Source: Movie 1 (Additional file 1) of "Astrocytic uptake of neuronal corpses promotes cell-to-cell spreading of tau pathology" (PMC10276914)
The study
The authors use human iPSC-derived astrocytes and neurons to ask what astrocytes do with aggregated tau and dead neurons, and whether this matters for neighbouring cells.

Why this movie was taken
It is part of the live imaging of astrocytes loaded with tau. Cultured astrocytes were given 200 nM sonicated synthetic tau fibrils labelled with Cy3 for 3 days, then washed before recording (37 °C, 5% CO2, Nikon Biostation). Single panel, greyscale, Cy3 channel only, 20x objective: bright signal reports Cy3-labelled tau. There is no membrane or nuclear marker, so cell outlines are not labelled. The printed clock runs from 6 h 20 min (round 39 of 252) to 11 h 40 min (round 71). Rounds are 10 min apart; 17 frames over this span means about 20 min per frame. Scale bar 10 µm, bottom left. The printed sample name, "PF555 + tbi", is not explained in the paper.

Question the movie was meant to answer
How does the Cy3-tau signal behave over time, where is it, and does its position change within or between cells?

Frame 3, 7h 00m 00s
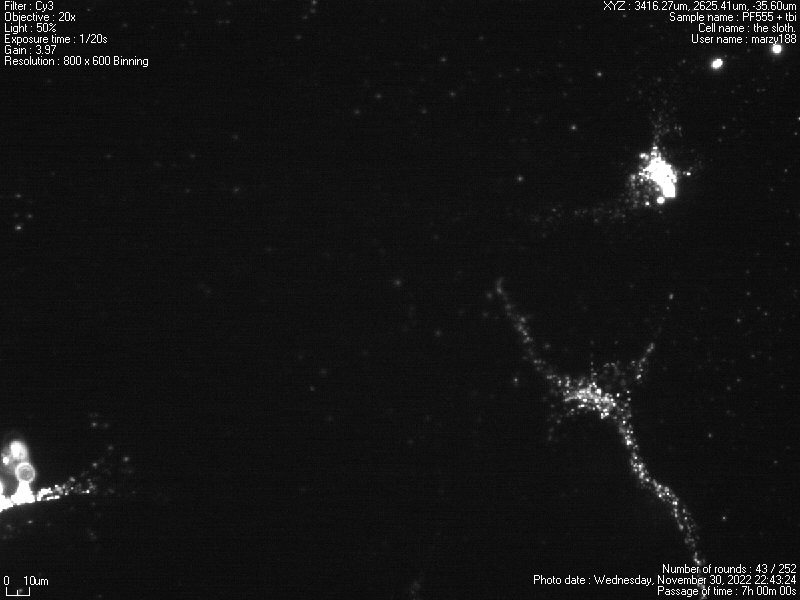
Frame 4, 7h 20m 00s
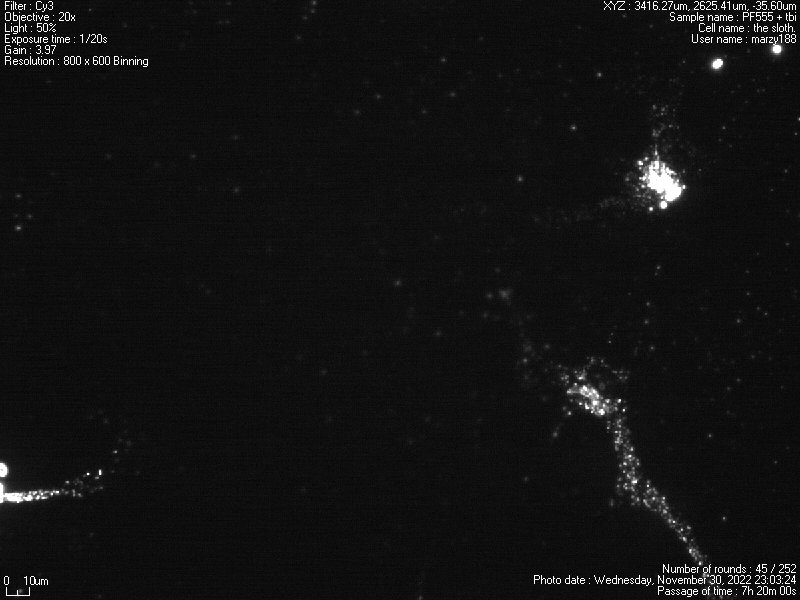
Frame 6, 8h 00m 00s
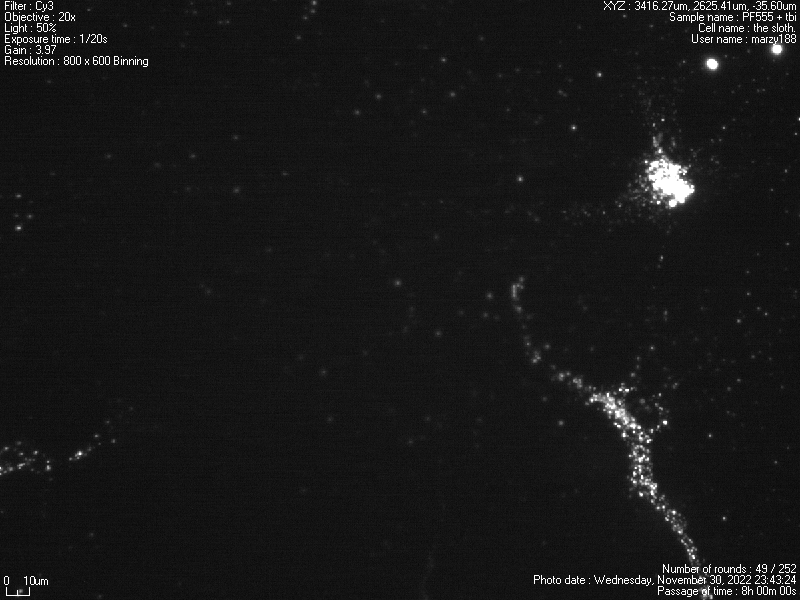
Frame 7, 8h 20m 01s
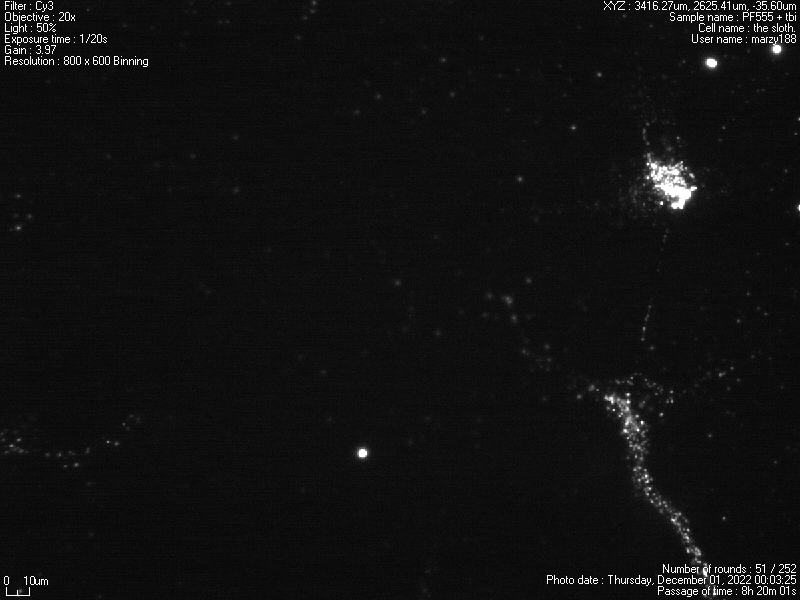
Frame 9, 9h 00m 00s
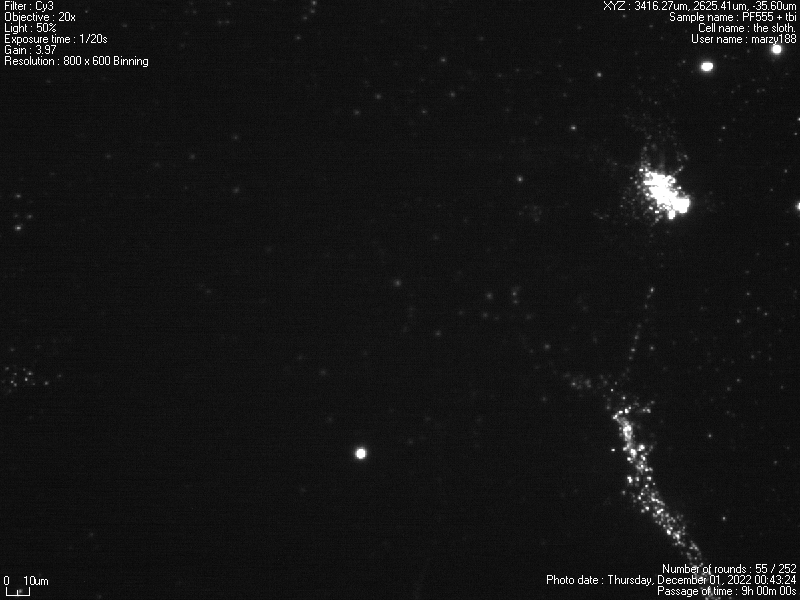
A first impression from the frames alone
Only small, dim tau compartments enter the thin processes; large deposits stay by the cell body. In every frame with a thin file (7h00, 8h00, 8h20-9h00, 10h20-10h40, 11h00-11h40) the file holds fine, dim puncta. The upper cell's deposits a few micrometres across never leave the edge of its store, and brighter clumps of the elongated cell appear only in its store and broad lower process. This looks like size sorting: a physical limit in narrow processes, or motors that move small vesicles while fused ones stay perinuclear. If so, any tau passed along such processes would come from a small-vesicle subset, and fusion could trap tau in its owner. The size contrast is seen; sorting is inferred, and thin processes could look dim simply because they hold less volume in focus.

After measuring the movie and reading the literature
Dim tau dots in thin processes: sorting unproven
In one astrocyte the tau dots in thin processes carry perhaps a quarter less light than dots at the edge of the same cell body, with wide overlap, so the movie does not show that thin processes admit only small tau compartments.

The first reader saw that thin processes hold only fine, dim tau puncta while large deposits stay by the cell body, and suggested size sorting. The tests that would settle this (unsaturated, resolved imaging with a membrane marker, and a cell whose large deposits meet a thin process) cannot be run on this movie, and no other movie exists.

Part of the appearance is real. In one elongated astrocyte, over 10 frames, none of 114 spots in hand-traced processes was saturated, against 5 of 230 at the edge of the same cell body and two thirds of spots in its body and lower process. In the upper cell, two large deposits stay at its store in all 17 frames.

The fair comparison is with resolvable puncta at the edge of the same cell. Peaks in the processes are lower (0.62, 0.48-0.75), but the spots are also wider (1.30), and focus tilts across the field. Total light per spot differs less: 0.86 overall (0.70-1.10), 0.74 on the better-focused right (0.59-1.00; lower in 8 of 9 frames), 0.72 for width-matched spots (0.57-0.92) and 0.73 by aperture on the right (0.59-0.90). These results go against my first view that blur explains everything. Isolated fitted spots gave 0.87 (0.75-1.12; 5 of 10 frames). A two-fold deficit is excluded, and the distributions overlap widely.

The claim of exclusion is weaker. The elongated cell has no deposit of several micrometres to exclude. Crowding of process-like puncta alone reproduces, and slightly exceeds, its saturated area and bright patches (a check against). A saturated medium deposit also lies apart from the upper store in frames 11-13, and the supposed lower process is cell body late in the movie.

The paper prints this episode in Fig. S5b, matched by eye to frames 3 and 4; the tubes bear phase-dark swellings, so a rigid calibre limit is unlikely. Fig. 5 shows larger cargo in a TNT and at a tapered contact. No size comparison between body and processes was found.

The nearest known result is from the same lab: very large alpha-synuclein inclusions pass between astrocytes by contact, smaller ones by TNT (PMC5719970). Lysosome work points both ways.

Verdict: a modest bias of about a quarter, in one cell, is measured in most but not all versions. That thin processes admit only small compartments is not shown, and the mechanism is untested. Crowding, thickness, saturation and focus most likely make the main contrast (about 60%, inferred); modest real sorting remains possible (about 30%).

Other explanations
1. Modest real sorting by load or size into thin processes (about 30%). For: flux lower in 8 of 9 right-side frames, width-matched ratio 0.72, 0 of 114 saturated; precedent for alpha-synuclein. Against: wide overlap; all-spot and isolated fitted ratios include 1; no large objects in this cell; 1 cell; Fig. 5b marks a bright inclusion of roughly 1.3 µm by eye in a TNT and Fig. 5a a clump of about 2 µm at a tapered contact.
2. Strict calibre limit (about 5%). Against: in Fig. S5b the same tubes bear phase-dark swellings with little Cy3, so they can bulge; the left cell's narrow process (about 1-4 µm) carries saturated signal in frames 4-5, although it is not a TNT.
3. Motors move only small vesicles (a mechanism for 1, untested). Against: doubling lysosome diameter left active transport speed unchanged. For: enlarged somatic lysosomes fail to enter axons after ER tubule disruption.
4. Rare-event sampling (about 5% alone; also part of the best explanation): 2 large objects in one other cell and 114 non-independent file spots cannot show exclusion. Saturated spots are rare even at the edge (5 of 230), so about 2.5 are expected in 114 and seeing 0 is weak evidence.
5. Residual substrate specks counted as file spots: persistent ones were masked, a few may remain and would lower file flux.

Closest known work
NEAREST: PMC5719970 (passages read): same lab, human astrocytes, Cy3-alpha-synuclein; aggregates up to 5 µm transfer, 'very large inclusions' by direct contact, 'smaller aggregates' easily by TNTs. Left as new here: only a possible deficit of about a quarter in tau light per punctum, in one cell.
PMC10898102 (passages read): same lab, AD-brain tau, perinuclear stores and TNT transfer; no size comparison in those passages.
PMC8302662 (passages read): enlarged lysosomes kept out of axons after ER disruption; neurons.
PMC3908945 (passages read): larger lysosomes diffuse less, active speed unchanged.
PMC8291706 (passages read): fibril-loaded lysosomes move to the periphery and are transferred; neuronal line.
PMC10276914: source, text and figures read in part.

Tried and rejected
My first statement of 'no consistent deficit' was wrong: per-frame flux ratios are 1.33, 0.97, 0.73, 0.96, 0.55, 0.39, 1.03, 0.90, 0.84, 0.89, lower in 8 of 10 (sign p = 0.109). Left-side files alone showed no flux difference (33 against 42 spots, p = 0.84), but focus is poor there. The variants in a check were not corrected for multiple testing, and pooled p values treat repeated puncta as independent. Body-file flux comparison rejected (body saturated, unresolved); diameters rejected (puncta are mostly as narrow as specks); tracking rejected at 20 min spacing. The bright round object of frames 15-17 appears suddenly outside the files and was excluded.

